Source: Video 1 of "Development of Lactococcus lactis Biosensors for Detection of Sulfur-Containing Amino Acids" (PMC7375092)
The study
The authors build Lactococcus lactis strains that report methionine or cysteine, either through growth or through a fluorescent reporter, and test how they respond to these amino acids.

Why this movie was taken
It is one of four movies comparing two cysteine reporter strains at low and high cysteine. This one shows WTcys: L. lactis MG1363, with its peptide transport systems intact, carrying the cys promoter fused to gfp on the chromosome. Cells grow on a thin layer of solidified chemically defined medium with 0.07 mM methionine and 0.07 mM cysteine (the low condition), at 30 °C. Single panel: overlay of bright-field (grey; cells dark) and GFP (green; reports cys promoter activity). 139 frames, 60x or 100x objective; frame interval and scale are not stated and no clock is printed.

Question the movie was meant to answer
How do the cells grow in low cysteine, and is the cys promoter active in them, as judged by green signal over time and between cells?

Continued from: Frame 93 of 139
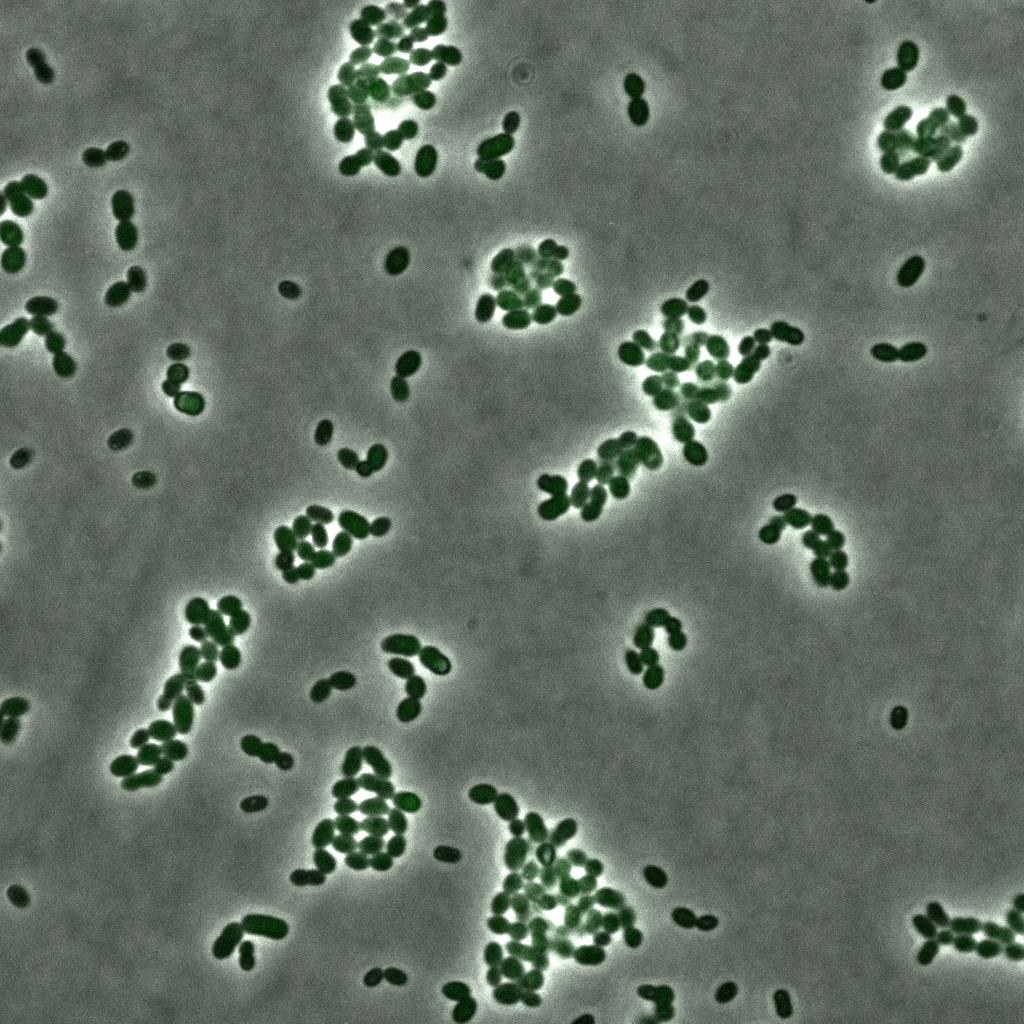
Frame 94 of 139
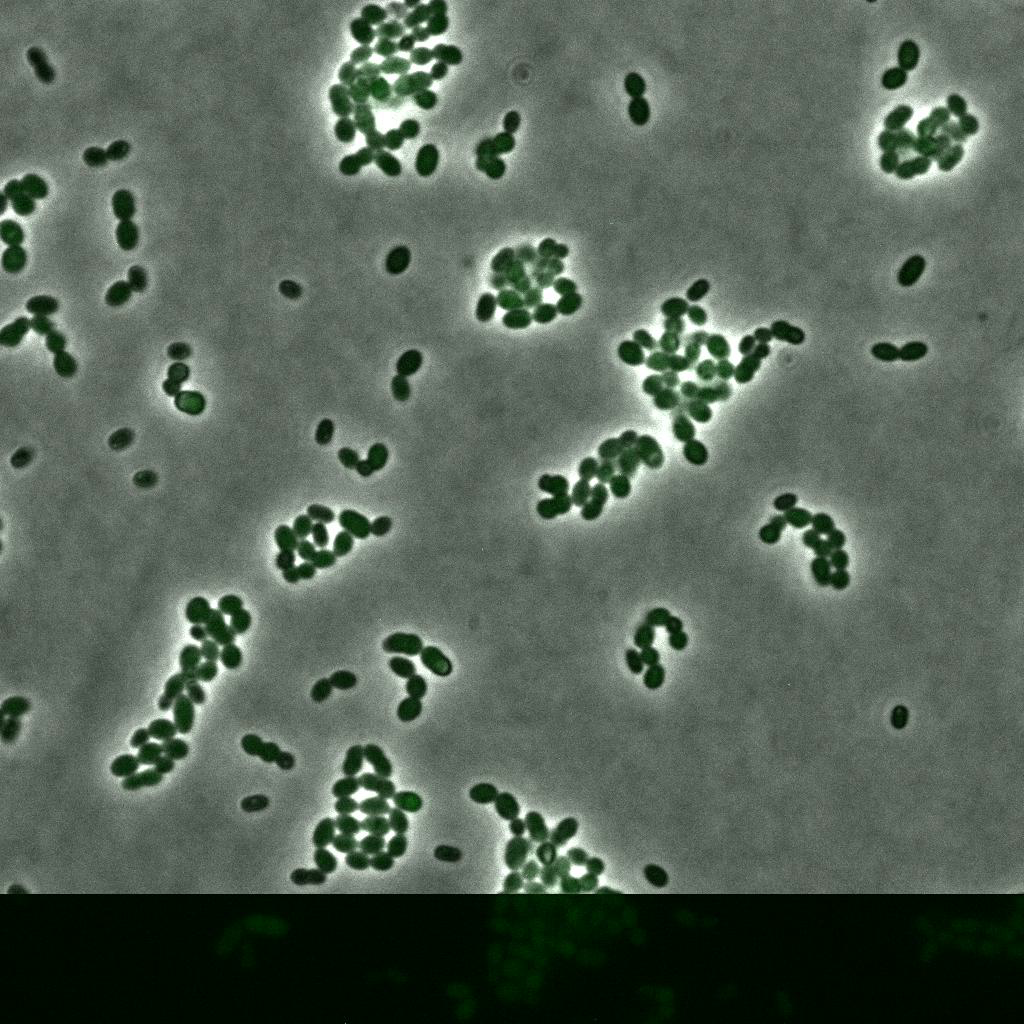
Growth adds little over this single step. Colonies and isolated cells keep their size, but the small group beside the uppermost colony probably resolves one more septum: its large middle cell becomes two offset daughters with no obvious gain in length, one of them blurring as it tilts. This fits wall hydrolases opening a septum that was already complete.

Bright-field is missing along the lower edge of this frame. That is an acquisition fault rather than cell loss, and it leaves the fluorescence there to be seen alone. The signal is weak but follows the cells: the large colony and the rod-bearing group glow above background, while the nearby isolated pairs are much fainter. Fluorescence in multiplying cells is therefore real and not created by the overlay, which supports cys promoter activity in them, although autofluorescence remains possible. The colony's stronger glow could partly come from stacked or out-of-focus cells, so it does not by itself show higher expression per cell. Elsewhere GFP holds steady over this step.

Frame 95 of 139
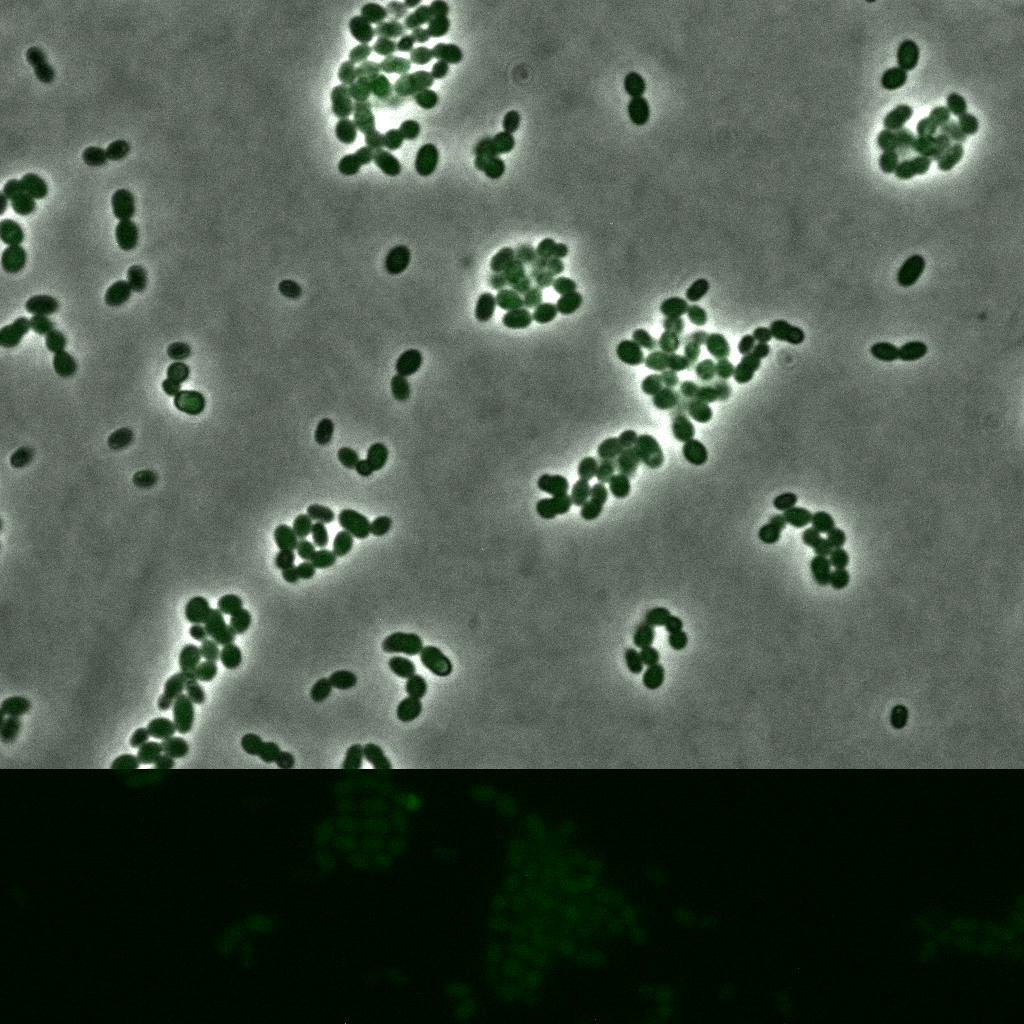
Growth and separation do not visibly advance over this step, and the groups still seen in bright-field keep their cell numbers and shapes. The useful evidence is fluorescence: bright-field is now missing over a larger area, so GFP can be read there by itself.

In the hexagonally packed colony, individual cells share a low, fairly even signal, and so do the cells in the single-file chain leaving the large colony. Stacking therefore cannot explain all of it, and cys promoter activity in growing lineages gains support, although autofluorescence could still contribute. The cell flanking the packed colony is about twice as bright per area as the colony. It belongs to the same lineage and has stayed undivided while brightening, so less dilution and continued synthesis probably both contribute.

The dark single cell beside that colony has about a third of the colony's signal, and the pale cell on its other side about a quarter, consistent with leakage or little GFP. Static and damaged cells thus differ clearly from multiplying ones on the same medium.

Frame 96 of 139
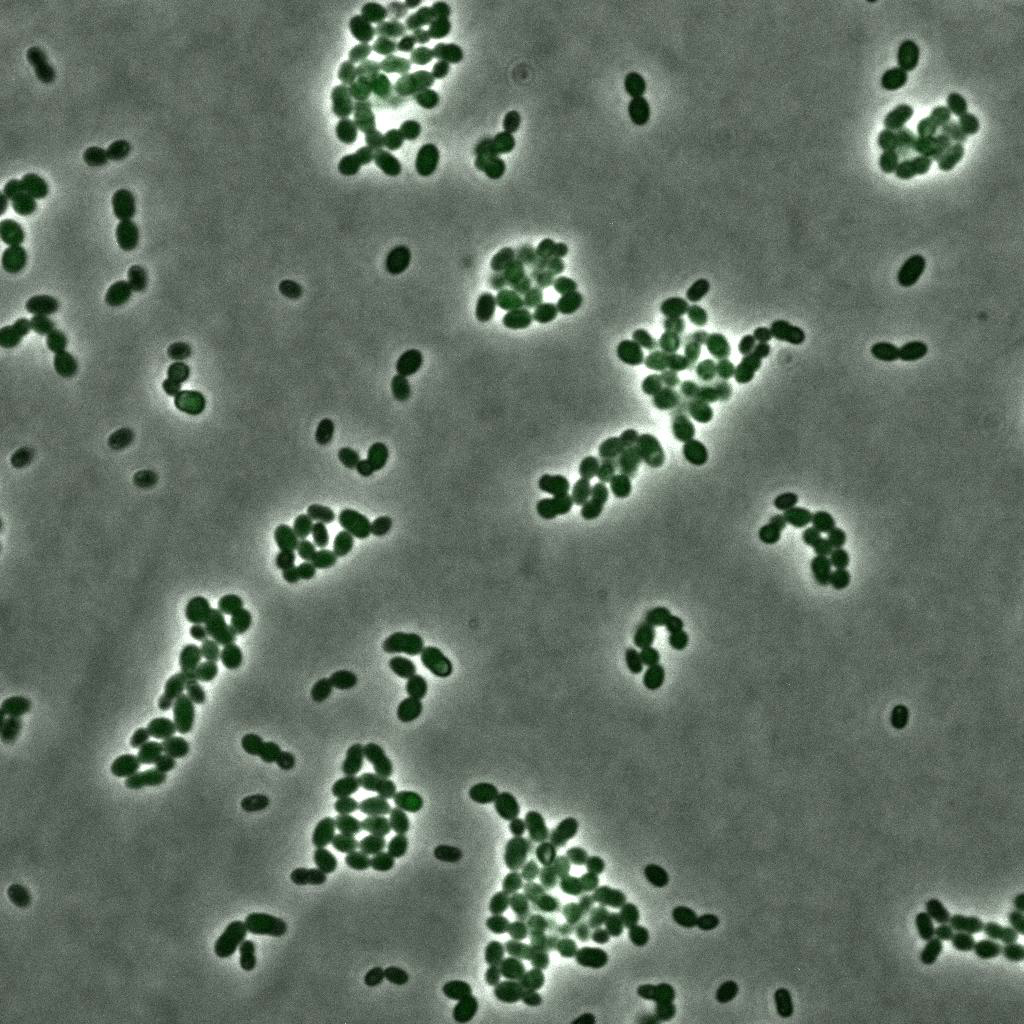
The population does not visibly advance over this single step: colonies, chains and isolated cells keep their numbers and outlines, and the pale-centred cell in the V-like group neither recovers nor bursts. Growth therefore remains slow.

With bright-field restored across the field, last frame's fluorescence can be matched to individual cells. The greyer pair touching the lower corner of the packed colony gave almost no signal there, while the colony cells beside it did. Cells sharing one microenvironment thus differ in GFP, which argues against scattered light or medium fluorescence as the source. The dim cells probably express little or have leaked, whereas the growing cells fit basal cys promoter activity.

In the brighter cell flanking that colony, the signal is concentrated in the outer half. This could be two unseparated daughters with unequal GFP, or a local GFP accumulation, so stronger promoter activity is only one explanation. There is no new induction elsewhere.

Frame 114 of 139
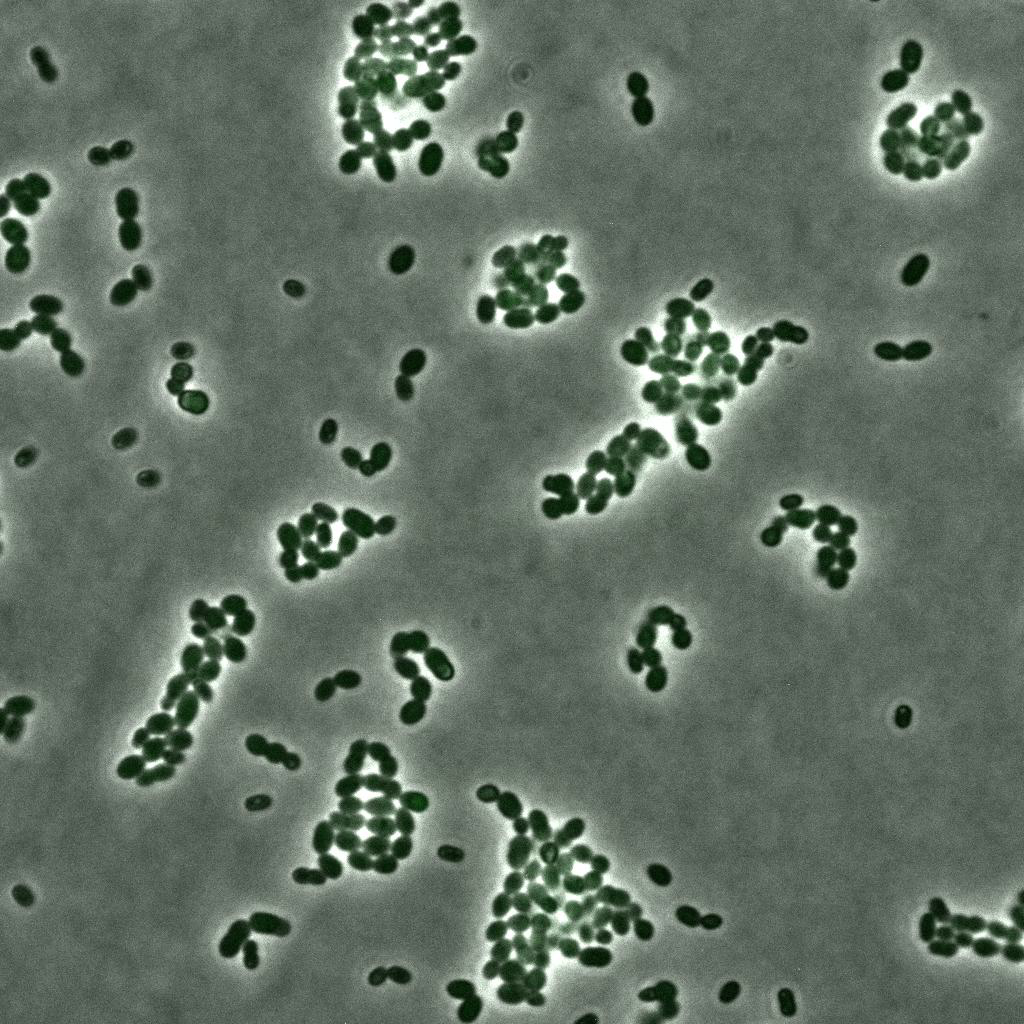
Net growth has nearly stopped: even over this longer interval, the packed colony, hook and arch gain little, and most isolated cells are unchanged. A little septal resolution continues. In the V-like group, the elongated top cell bends into two daughters, pulling the chain into an arch without clear mass gain. Its pale-centred neighbour persists without bursting.

Envelope failure now probably reaches lineages that had grown. The end cell of the chain leaving the large lower colony becomes shorter and paler, and the arch's free end cell gains a pale interior, although tilt could explain the latter. Transfer damage alone is therefore a less likely cause of the losses; autolysins acting as nutrients or energy run low would fit, but this is a guess.

Fluorescence falls by roughly 25–35% per area in the growing lineages, and the brightest cell, flanking the packed colony, loses about as much. Cells have almost stopped growing, so dilution cannot account for it. With synthesis failing in arrested cells, photobleaching, GFP turnover and acid quenching are all possible; most GFPs dim at low pH (PMC4914982), and lactococci make lactic acid. The dimming therefore does not show that the cys promoter has switched off.

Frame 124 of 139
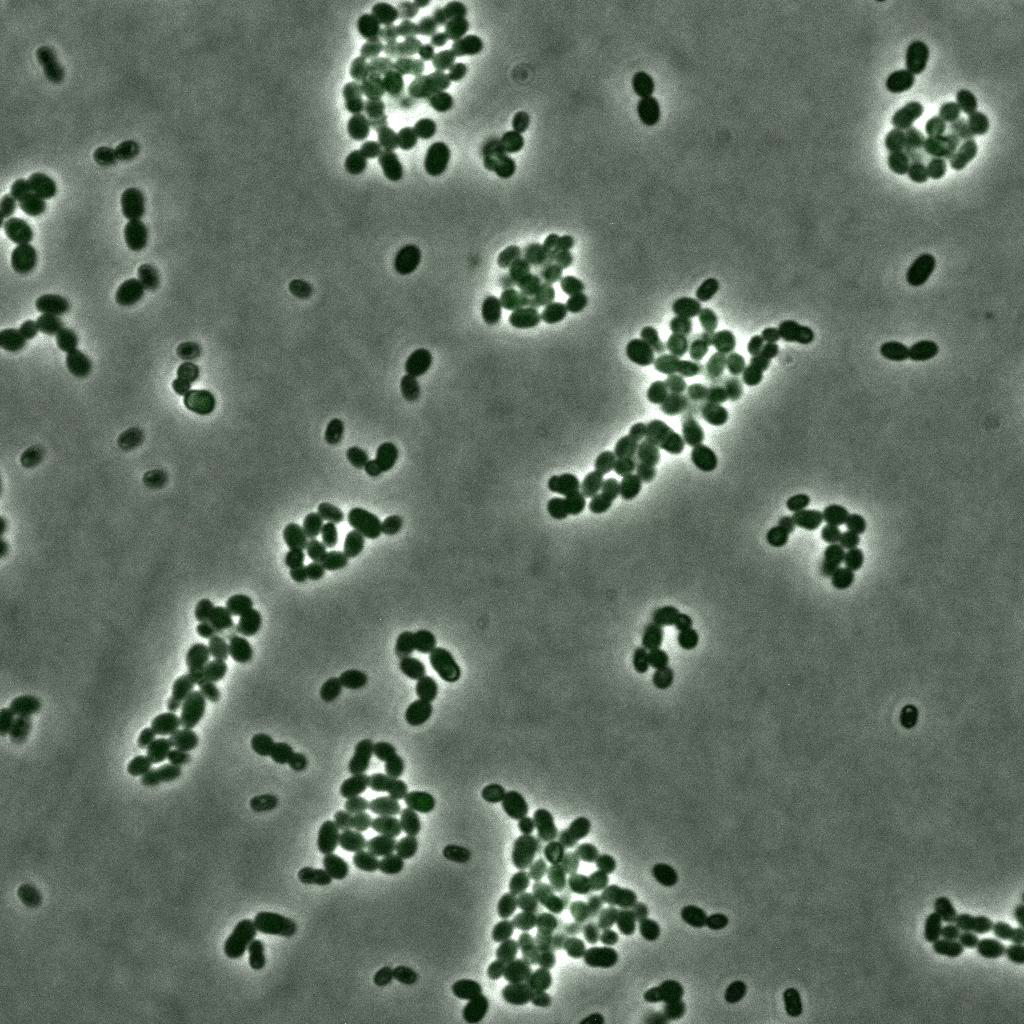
The population is now losing cells rather than gaining them: growth has all but stopped, and envelope failure continues one cell at a time. Early in the interval, the smaller cell of the isolated pair left of the central block turns paler, followed by the end cell of the small group beside the uppermost colony. The lower end cells of the long strip-shaped colony and, later, of the hook shrink abruptly without leaving a second daughter. These cells belong to different groups and their partners stay dense, so individual wall or membrane failure still fits better than a shock to the whole medium. Losses in the hook, which had grown, strengthen the case that starvation or acid stress now contributes, perhaps by unbalancing autolysins, though this is unproven.

In the arm of the central block, blurred cells abruptly settle into a sharp row, probably relaxing into the plane rather than multiplying.

GFP keeps fading in intact cells, by about another 10–20% per area, and the bright cell flanking the packed colony fades with them. Because cells with different histories dim together, a shared cause such as bleaching or acidification on top of arrested synthesis is likelier than many separate leaks. There is no new sign of cys promoter induction.

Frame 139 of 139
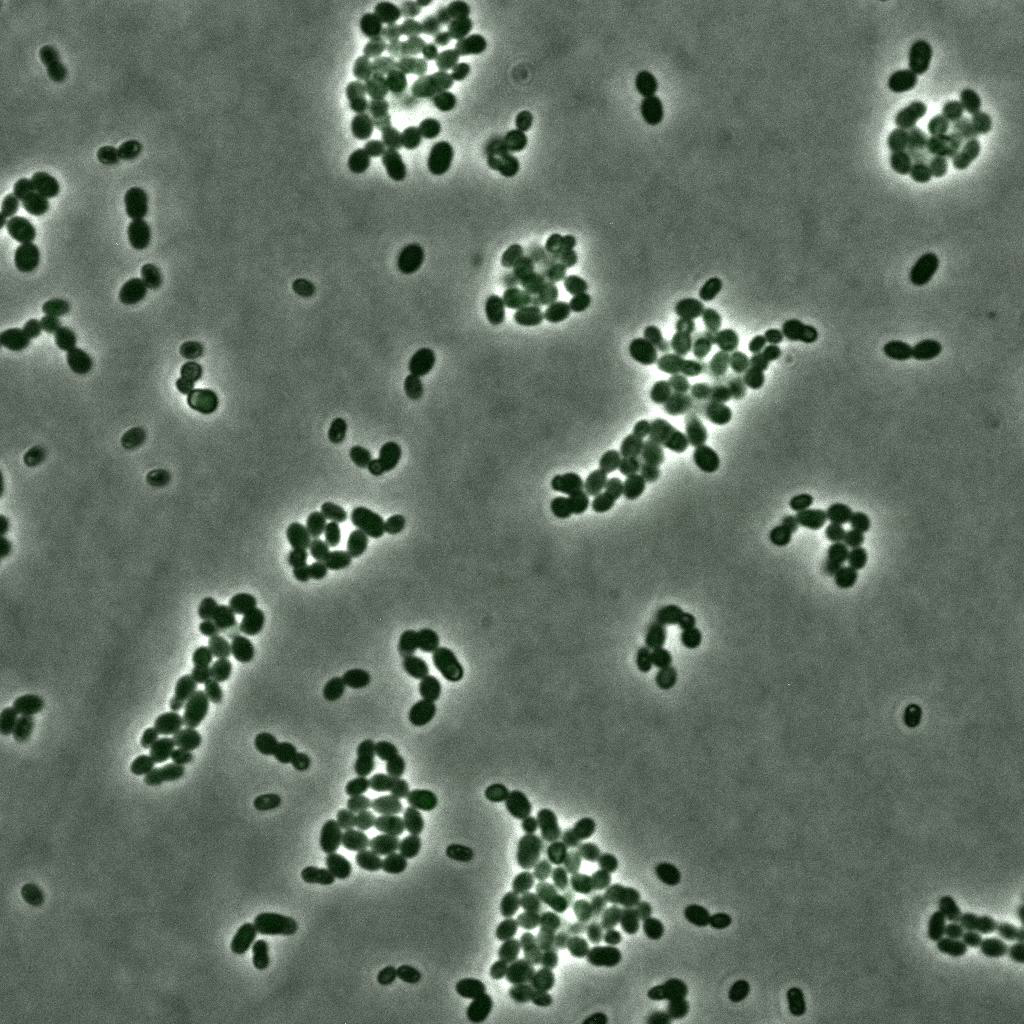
The population ends the movie in near-complete growth arrest, with single cells still failing. In the three-armed group near the lower flank, the left cell shrinks abruptly in the last frames and leaves no second daughter. Earlier in the interval, the upper cell of the branched chain beside the isolated pairs becomes smaller and paler, and the end cell of the short three-cell chain develops a pale centre. Their attached partners stay dense, so local wall or membrane failure remains the best reading. In the compact central colony, some cells blur or form rings, probably because they tilt out of plane rather than lyse.

Low cysteine therefore supported only a limited, uneven burst of growth, although exhaustion, acid and transfer damage cannot be separated here. GFP fades a little further, to about half its mid-movie peak per area, and the bright cell flanking the packed colony fades too. Together with the earlier brightening of growing lineages, this fits a modest pulse of cys promoter activity around the growth slowdown, then arrested synthesis with bleaching, turnover or acid quenching. How much depends on cysteine, and how much of the signal is autofluorescence, needs the high-cysteine movie and a promoterless control.

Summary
Lactococcus lactis grows by adding wall and splitting septa with hydrolases, so attached daughters form chains. Until about frame 40 most cells stayed nearly static, but a few pairs enlarged slowly almost from the start (about 35% in the fastest pair between frames 15 and 42). From about frame 23 some cells paled and some shrank abruptly, suggesting envelope failure. From about frame 42 a minority grew faster, splitting septa as it gained mass, and multiplied quickly from about frame 57 to 85: one compact group on the upper flank grew more than threefold in area between frames 57 and 94. Its neighbours often did not grow. Incompletely separated chains buckled into hooks and arches, while colonies packed together. Growth slowed across separated colonies from about frame 85 and had nearly stopped by frame 97, while single cells kept shrinking or paling to frame 139. Nutrient exhaustion and acid are both possible causes. GFP was weak and uneven but not constant: it rose in growing lineages around frames 65–85, then fell to about half by the end.

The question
The movie answers this partly. Growth is clear: in low cysteine it was slow at first, limited to some cells, and short, with little gain after frame 97. The promoter was probably active in growing cells. Frames 94 and 95, where bright-field is missing, show fluorescence confined to cells and stronger in growing colonies than in isolated or pale cells. Between frames 65 and 80 several growing groups, small chains included, gained about 10–45% in GFP per area despite dilution, while static cells dimmed. One undivided cell flanking the packed colony brightened by about half by frame 90. This fits a modest pulse of promoter activity as growth slowed. It does not show that low cysteine caused it: in the companion high-cysteine movie of this strain, fluorescence also rises as growth runs out and then fades, later and at least as strongly, although display scaling is unknown. The late fall in all cells could be bleaching, turnover or acid quenching after synthesis stopped. A promoterless control would be needed to exclude autofluorescence.

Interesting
First, cells on the same medium began growing at different times or never. This could reflect unequal reserves or transfer damage. I am confident of the difference, not its cause. Viability dyes and tracking from cysteine-rich versus starved precultures would help, as would rescue by fresh medium.

Second, cells shrank one at a time while attached partners stayed dense, both before fast growth and after it stopped. One lost about a fifth of its area and of its GFP in a single frame step, which fits leakage through a failed envelope. Autolysins are likely but unproven: MG1363 lacking AcmA loses autolysis under laboratory conditions, whereas strain IL1403 still lyses through prophage endolysins (PMC5247546), so AcmA is a better first suspect here than prophage. Propidium iodide imaging with an acmA mutant would test this, and buffered medium would test acid stress.

Third, GFP peaked as growth slowed and then faded with arrest. Falling dilution, cysteine depletion and a general response to slowing could each raise it, and acid or bleaching could each lower it. Feeding cysteine at the slowdown, a constitutive or pH-stable reporter in the same strain, and a cmbR mutant would separate promoter control from these effects.

